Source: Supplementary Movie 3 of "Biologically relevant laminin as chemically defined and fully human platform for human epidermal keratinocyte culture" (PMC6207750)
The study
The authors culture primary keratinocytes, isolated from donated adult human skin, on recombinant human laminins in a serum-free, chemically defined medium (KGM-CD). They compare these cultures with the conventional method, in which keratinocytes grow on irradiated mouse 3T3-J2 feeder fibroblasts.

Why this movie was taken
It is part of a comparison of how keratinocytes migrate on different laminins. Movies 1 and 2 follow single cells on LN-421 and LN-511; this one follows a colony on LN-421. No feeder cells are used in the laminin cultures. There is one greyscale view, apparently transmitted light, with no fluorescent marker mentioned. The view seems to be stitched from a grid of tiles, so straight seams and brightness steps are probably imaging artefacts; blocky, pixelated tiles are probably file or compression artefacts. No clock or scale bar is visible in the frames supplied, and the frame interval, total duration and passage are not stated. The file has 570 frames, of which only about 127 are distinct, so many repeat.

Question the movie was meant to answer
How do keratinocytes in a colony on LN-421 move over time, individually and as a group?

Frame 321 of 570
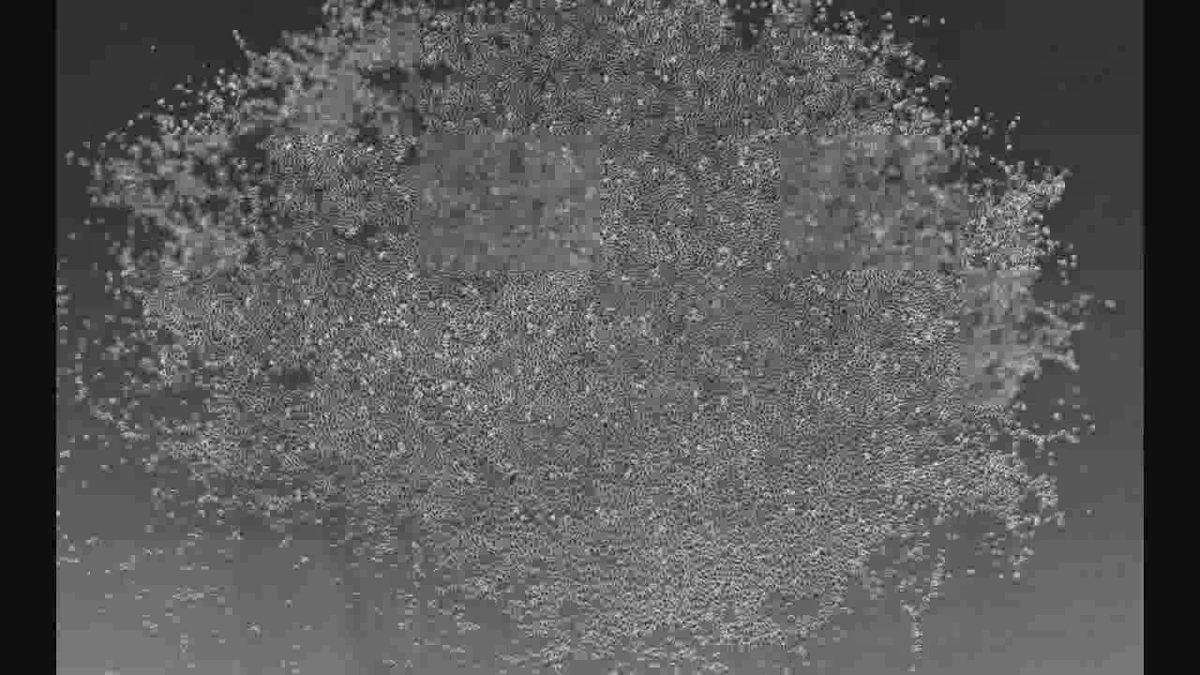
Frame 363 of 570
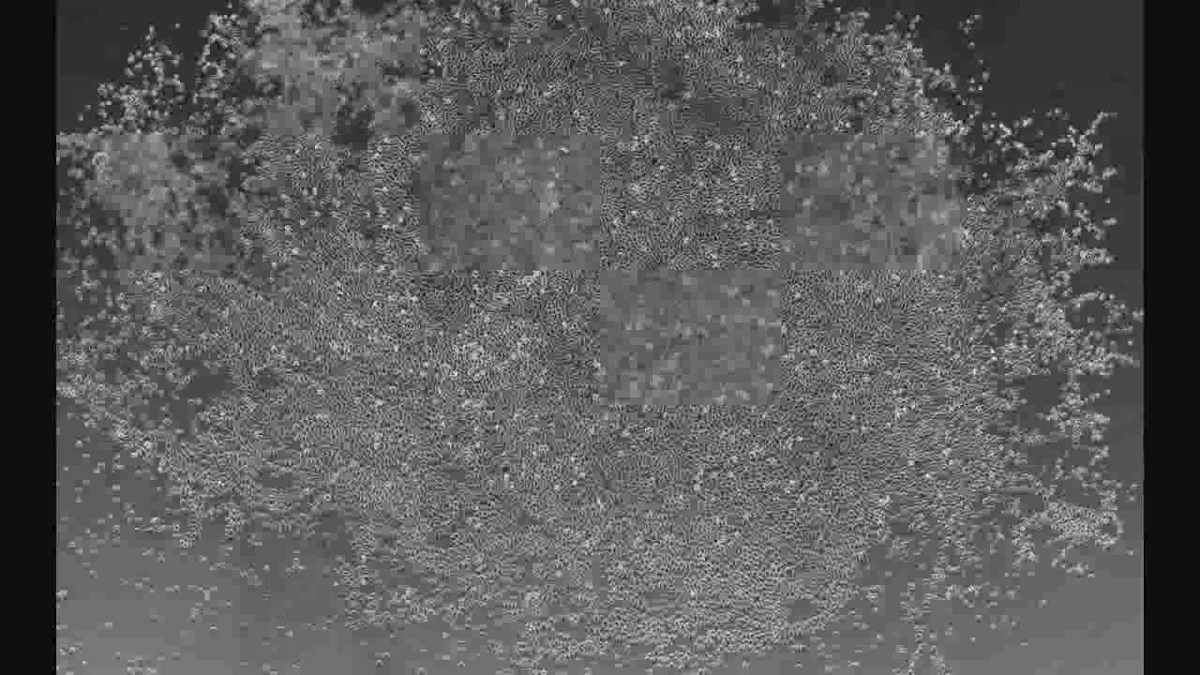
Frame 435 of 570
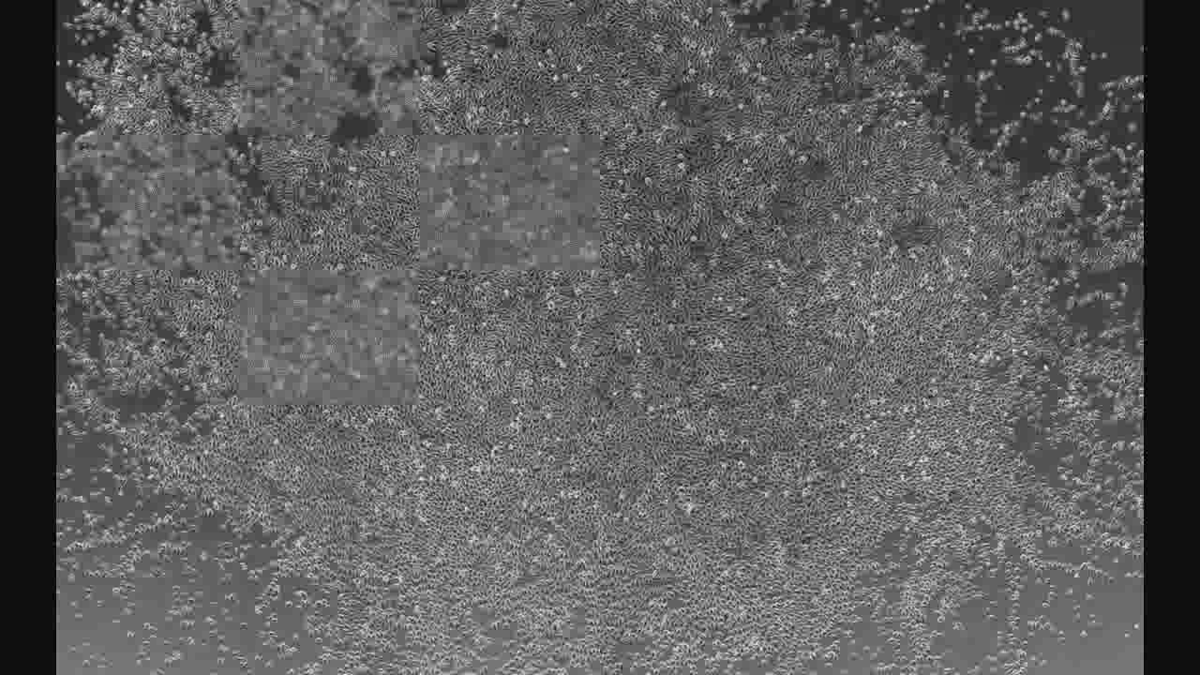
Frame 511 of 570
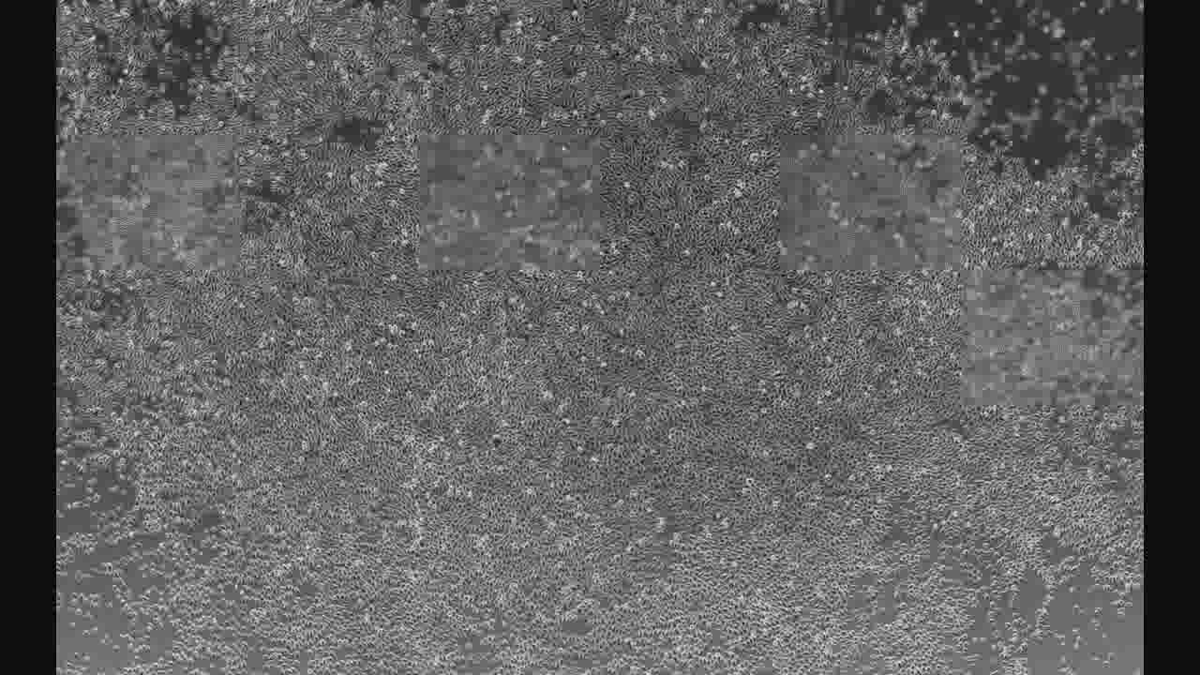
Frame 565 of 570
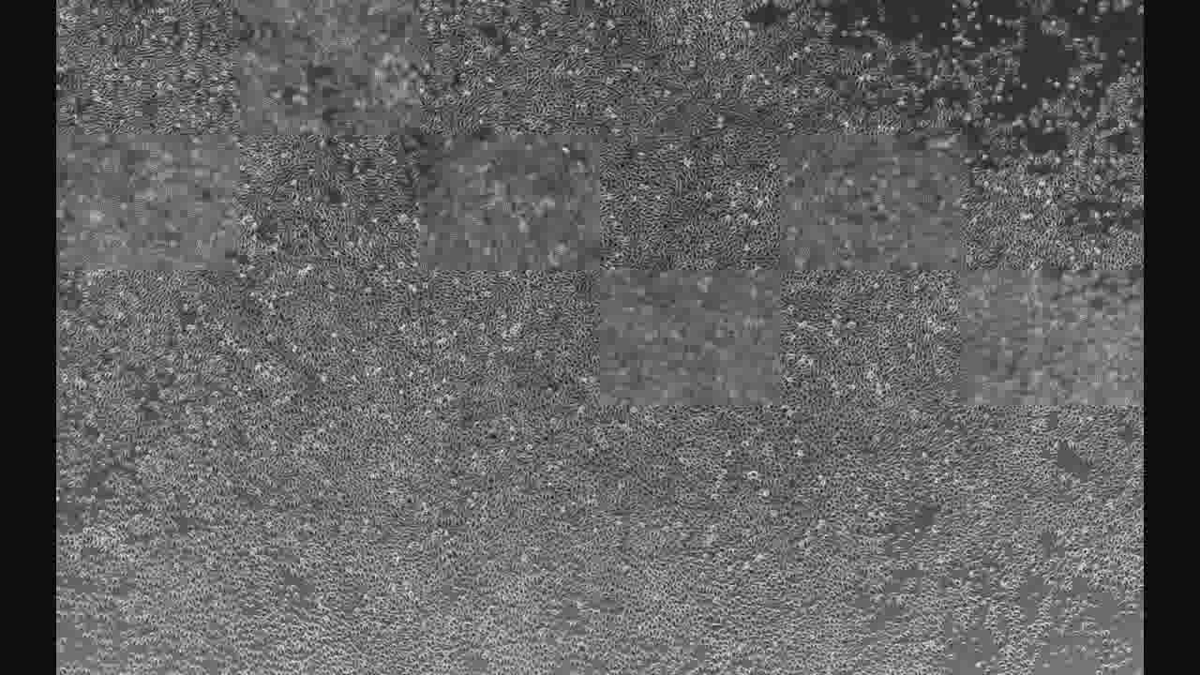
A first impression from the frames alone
A bare hole stays at nearly the same substrate position while packed cells stream around it. Seen: a dark, cell-poor hole is visible at about the same place in the close-ups from about frame 307 or 339 to frame 548. It changes size and outline, but it is not carried outward. The earlier notes recorded it opening, enlarging and shrinking, but not that its position is fixed. They also report packed cells in the flank streaming outward by up to about two-thirds of a cell spacing per successive image. A hole that was only a tear between neighbours should travel with those neighbours. Inference: the hole is either tied to the substrate (poor LN-421 coating, a scratch, a residue, or a spot lacking cell-made matrix) or regenerated at a fixed point where streams diverge. This weakens weak cell contacts as the only explanation for gaps. Caution: the hole lies beside a tile seam and one adjoining tile is often blocky, although the hole also appears in frames where its surroundings are resolved.

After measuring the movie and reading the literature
Two gaps stay put while skin cells move
In one movie of a spreading sheet of human skin cells, two small bare spots stay at, or come back to, the same places on the dish while the sheet around them moves; a poor patch of dish surface is the likeliest cause but was not tested.

The cause of these holes cannot be tested here: nobody imaged the coating beneath them, and the paper's two other movies contain only single cells. What can be tested is whether the holes stay put while the sheet moves, and they do.

As this one colony spreads on LN-421, its loose upper-left flank fills in around frames 271-295. The first reader's hole, A, sits at (354,132). A second, B, lies about 100 pixels away at (430,69). In the 47 distinct images from frame 295 on, A shows bare dish in 25 of 26 resolved images, and B in 35 of 47. Their centroids scatter by only 3-5 pixels, and drift is under 0.4 pixel per image. Neither tile seams nor dirt on the optics explains them.

The sheet around them travels. Around A, 30 of 35 windows gave reproducible motion and 28 of those moved at least 2 pixels per image, 22 of them leftward. Around B it was 23 of 29, all moving and 20 leftward. A gap riding with its neighbours would have moved about 140 pixels. Motion inside A itself is poorly measured, and four nearby windows move rightward or hardly at all.

Rechecking narrowed my first account. Only B is seen to close and reopen in resolved images, and some of its closures are near threshold. A's apparent closures are almost all in blocky images, where 4 of 25 real holes were lost in simulation. A is better described as one long-lived hole that finally closes. Random relocation of gap episodes no longer singles out A once short breaks are merged (p=0.08-1.0), while B remains unlikely as a second site (p at most 0.007). So the case for A rests on its fixed position in a moving sheet, not on recurrence.

A poorly adhesive spot on the dish explains both holes most simply. Both sites were emptier than 99% of comparable sites before the sheet closed, though late-filled places tend to be. A parting of cell streams is visible around A but not B, which weakens a purely flow-made hole. A slowly healing remnant remains possible for A.

The paper cites this movie only for rotational motion; none of Figs 1-4 or the supplements read reports the holes. Keratinocyte gaps over deliberately non-adhesive circles are well known. What is left is modest: two unplanned fixed gaps in a moving primary sheet. Staining the dish for LN-421 and cell-made LN-332 would settle the cause.

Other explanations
1. Standing divergence or stagnation point of the flow (about 20%). For: around A motion is upward above-left and downward below, with near-still or rightward windows at four places. Against: no such parting at B. An obstacle would give the same parting, so flow at A cannot decide.

2. Slowly healing remnant of the open embayment (about 20%, raised). For: A and B were the last parts enclosed, around frames 271-295; A is open in 25 of 26 resolved images and then closes, with no proven reopening. Against: B reopens; the surrounding sheet moves on. It can coexist with a poor patch.

3. Imaging artefact: seam, optics or compression (under 5%). For: A touches the y=134 seam and B is about a dozen px from the expected x seam at 417. Against: open in resolved tiles; interior seam stretches reach at most 0.03 bare fraction; the same place in other tiles at most 0.02.

4. A tear simply carried by its neighbours: not supported as the explanation of position (drift under 0.4 px per image against about 3). Weak contacts may still help a gap to form.

5. Several unrelated holes mistaken for one: for A unlikely, since it is open in nearly every resolved image; for B, successive gaps at one site remain possible, but the shared site is rarely matched by random placement (p at most 0.007).

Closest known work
Nearest opened: PMC4309897 (passages read). HaCaT keratinocyte sheets around printed non-adhesive circles always closed 100 micrometre gaps, closed 150 micrometre gaps in about 20% of cases and never 200; contraction was intermittent. Same: keratinocyte gaps held by the substrate with fluctuating edges. Differs: deliberate patches, no sheet streaming past, and no reopening in the passages read. Left as new: two unplanned fixed sites in a moving primary-keratinocyte sheet on LN-421, one of which reopens.
Kim et al. 2013, PMC3750079 (could not be opened; known through PMC4309897): moving monolayers envelop but never invade non-adherent islands. Closest geometry.
PMC13469578 (passages read): spontaneous holes in MDCK sheets from collective motion, which heal or persist; high substrate friction prevents them in the model.
PMC4510701 (passages read): gap shape controls closure on uniform coating.
PMC6131553 (search abstract only): collective motion in confluent keratinocytes; no fixed holes mentioned.

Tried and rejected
Rejected after rechecking: my draft claim that both holes close and reopen (true only for B) and that recurrence at A beats random placement (fails once brief breaks are merged). Fine-window flow was unreliable and replaced by larger windows with split halves. Seam and optical-dirt tests rejected an artefact; automatic x-seam detection mostly found codec block edges and was not used. Scale and frame interval are unknown, so no micrometres or hours are claimed.

